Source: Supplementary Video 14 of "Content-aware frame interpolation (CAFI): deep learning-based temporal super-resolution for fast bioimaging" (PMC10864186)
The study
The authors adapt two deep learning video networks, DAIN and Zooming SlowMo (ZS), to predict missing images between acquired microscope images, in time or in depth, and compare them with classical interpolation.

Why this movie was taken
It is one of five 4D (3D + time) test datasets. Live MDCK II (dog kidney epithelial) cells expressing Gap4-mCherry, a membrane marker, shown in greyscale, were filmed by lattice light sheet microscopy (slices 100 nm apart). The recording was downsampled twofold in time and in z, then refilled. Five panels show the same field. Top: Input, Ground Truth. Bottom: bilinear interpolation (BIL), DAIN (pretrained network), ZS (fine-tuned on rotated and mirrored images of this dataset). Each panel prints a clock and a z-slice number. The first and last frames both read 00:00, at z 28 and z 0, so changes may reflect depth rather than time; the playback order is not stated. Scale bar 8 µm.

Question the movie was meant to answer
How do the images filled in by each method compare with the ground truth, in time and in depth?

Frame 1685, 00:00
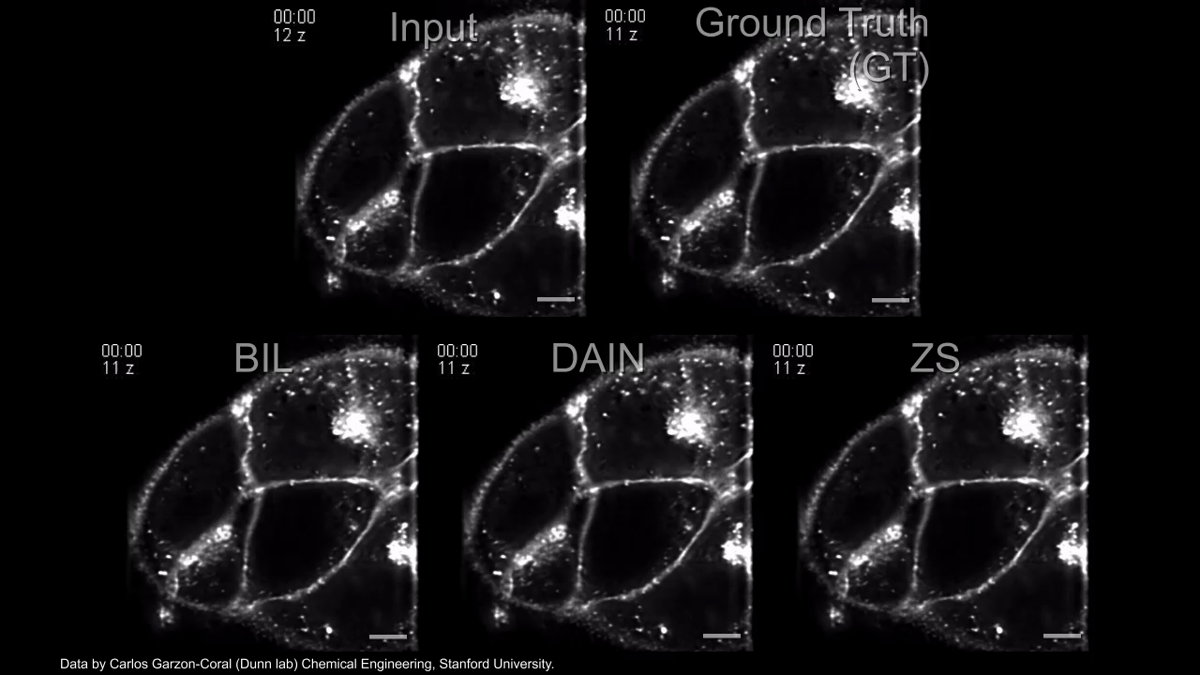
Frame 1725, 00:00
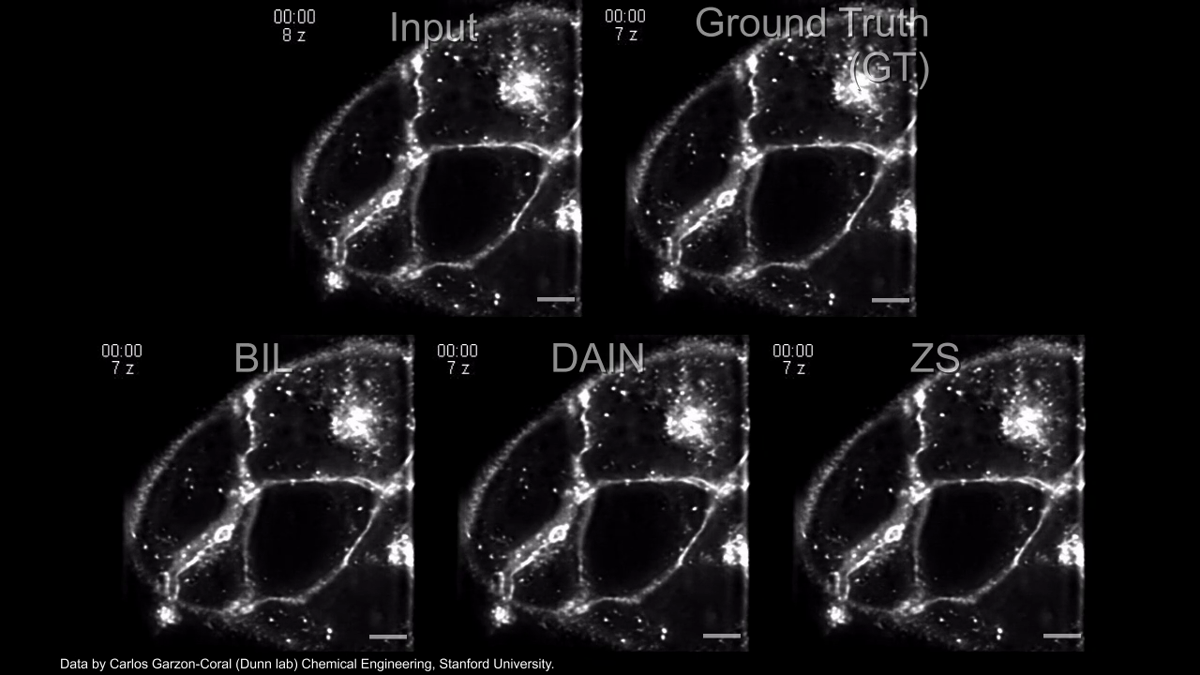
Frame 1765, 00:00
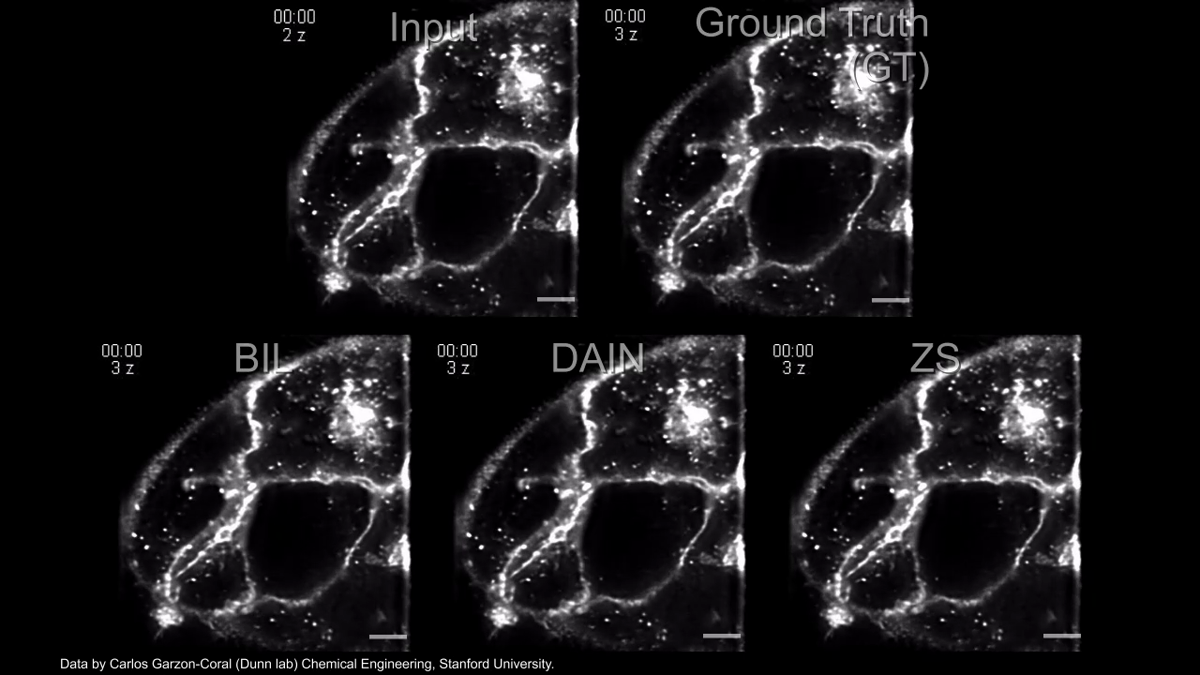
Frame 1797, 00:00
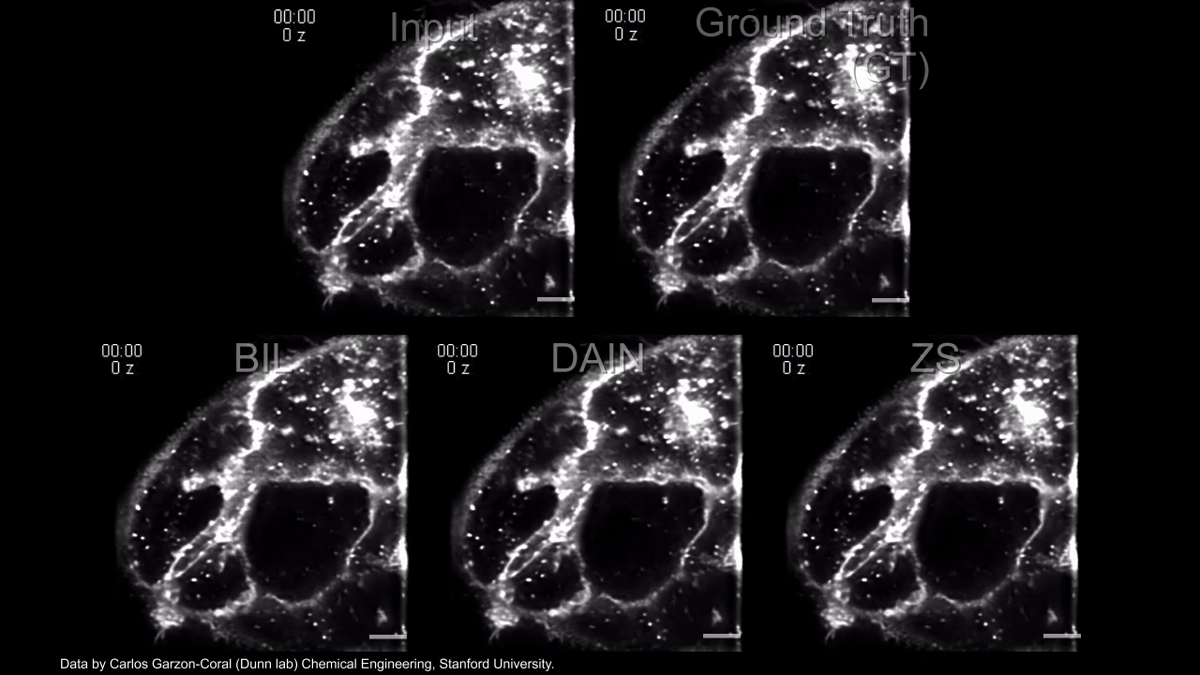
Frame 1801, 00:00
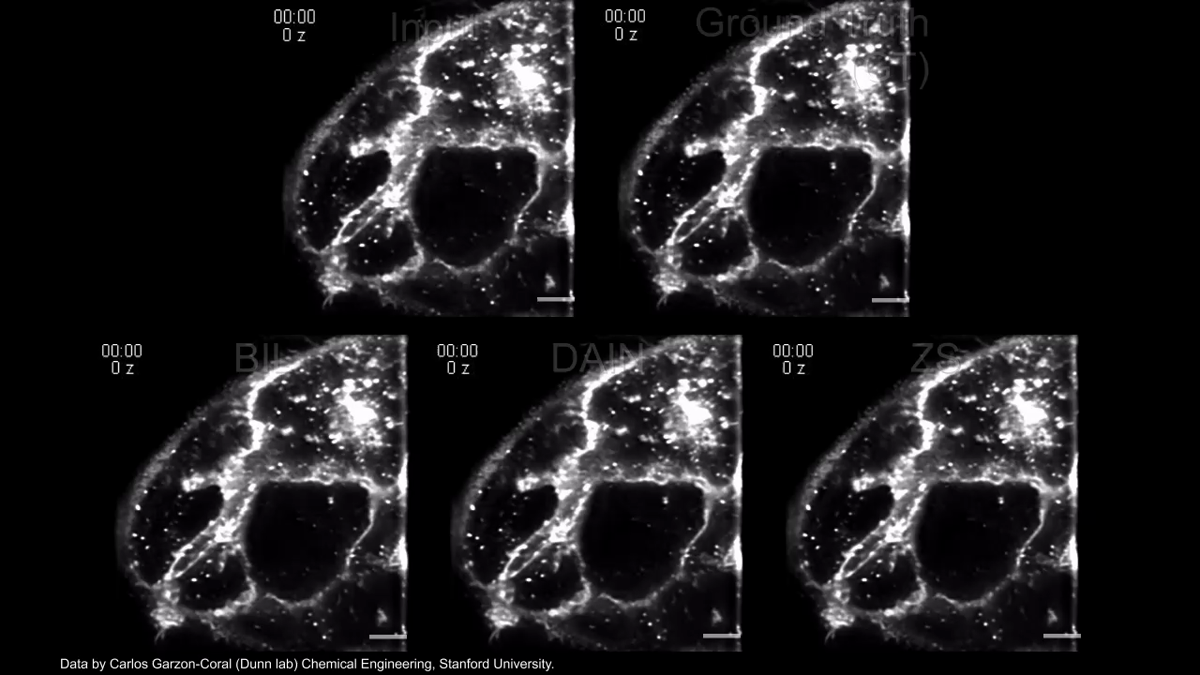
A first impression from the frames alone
Two membranes of one contact separate around a narrow dark slit. Seen: the wedge boundary appears as a single hazy ridge at about z 11, becomes paired strands by z 7 to 5, and at z 0 encloses a long dark slit. The other contacts in the island stay single or smear, so this splitting is local. Inference: the slit may be a lateral intercellular space, a sliver of a further cell, or a deep fold. If it is an intercellular space, the neighbours are not sealed face to face near the base here while adhering above, which is a useful structural clue about immature or opening contacts.

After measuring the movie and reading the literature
A roofed ridge runs beneath one kidney cell
In one cell at one time point, the dark slit near the bottom of this kidney-cell island looks in side view like an arch with a roof rather than a cell contact opening up; what fills the arch, a neighbour's foot or an empty fold, was not tested.

What cannot be tested comes first: this is one structure, in one cell, shown at this depth at one clock time and in one membrane colour. Neither ownership of the membranes nor what fills the slit can be tested here.

The first reader saw a contact whose two membranes part around a dark slit. The paired strands are real. They appear from about z 8 to z 0, in all five panels at z 0 including the acquired Input, with little saturation. The strip is about 3-3.5 µm wide and 20 µm long by the printed bar.

The interpretation does not hold in side view. I rebuilt the slices and cut across the strip, as the reader suggested. The strands are the legs of an arch. A roof is present at 9 of 9 positions in the outer half, 6 passing a strict test, but at only 1 of 7 towards the junction; overall 7 of 16 pass strictly, against 4 of 67 on other boundaries. The actual left/wedge contact is another membrane beside the arch. Only near the three-cell junction does its foot slope under the left cell and meet the strip. There, where no roof is resolved, the first reading survives as a minor possibility.

Above the strip I see one left cell and no dividing line. The measurement is less clean: puncta and haze remain above the outer third up to z 28, in 8-9 of 16 positions, and only the stretch around 57-81 px is clearly empty. A partial septum is not excluded.

I favour a neighbour's basal foot (about 45%): tilted contact, origin at the junction, a bright plate at z 0-3 and a spiky patch beyond the free edge. Against it, the roof is highest far from the junction, and wall brightness proves nothing, because a free edge and some contacts are as bright as others. A fold or gap under the cell (about 33%) is close behind. Two-colour mosaics or dye would decide.

The source paper uses these cells to score interpolation. Figs S17-S19, all opened, repeat one more basal image with a similar oblique streak at t2, without comment. Cells pushing protrusions under each other are known (PMC5357043), as are cryptic lamellipodia in MDCK (PMC8784505). Only the narrow roofed shape might be new, seen once. The useful result is the corrected geometry.

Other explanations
1) Fold or fluid-filled gap under the left cell (about 33%). For: roofed, darker interior, tallest towards the free edge. Against: tilted neighbour foot, bright walls; both weak. Not excluded. 
2) A cell sliver, or a two-part left cell with a partial basal septum such as late division (about 13%). For: vertical streaks and a puncta band above the outer third, with signal there up to z28 in 8-9 of 16 positions. Against: no line crosses the left cell by eye, and the space above is empty around 57-81 px at z16-20. 
3) Lateral intercellular space, the contact opening near the base, as first proposed (about 7%). Against: the left/wedge contact is a separate sheet; the outer half is roofed. It survives only near the junction, where the contact foot meets the strip and no roof is resolved. 
4) Interpolation, saturation or display artefact (about 2%). Against: present in Input and all methods, smooth over slices, low saturation.

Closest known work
Nearest: PMC5357043 (opened, keyword passages): review stating that spread epithelial cells often overlap, crawling over or extending protrusions under each other, giving a flat lateral membrane, and placing cryptic lamellipodia at the lower lateral membrane. Same: protrusion under a neighbour, tilted contact. Left as new: only a possible narrow, roofed shape, n = 1. 
PMC8784505 (opened, passages): MDCK cryptic lamellipodia beneath neighbours while apical junctions are kept, measured as two-colour overlap. Same: cell type and geometry. Differs: overlap is assigned by colour; collective migration; no arch in the passages read. 
Farooqui and Fenteany 2005, cited in PMC5357043: not opened. 
PMC10173786 and PMC7810754: abstracts seen only.

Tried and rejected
Flood-fill test of whether the triangular area joins the left cell: uninformative, because paths leak (triangle-wedge bottleneck 23.9, same as triangle-left). Counting membranes by line brightness: free edge and several contacts overlap the walls. Interior brightness (about 40-60 at z1-3, outer half; 5-25 in nearby cytoplasm) cannot tell cytoplasm from fluid because walls blur into it. Roof along the whole strip: not supported, 1 of 7 inner positions. Clear space above the whole strip: not supported, puncta or haze remain above the outer third. Time course: impossible, only z28 is played over time.

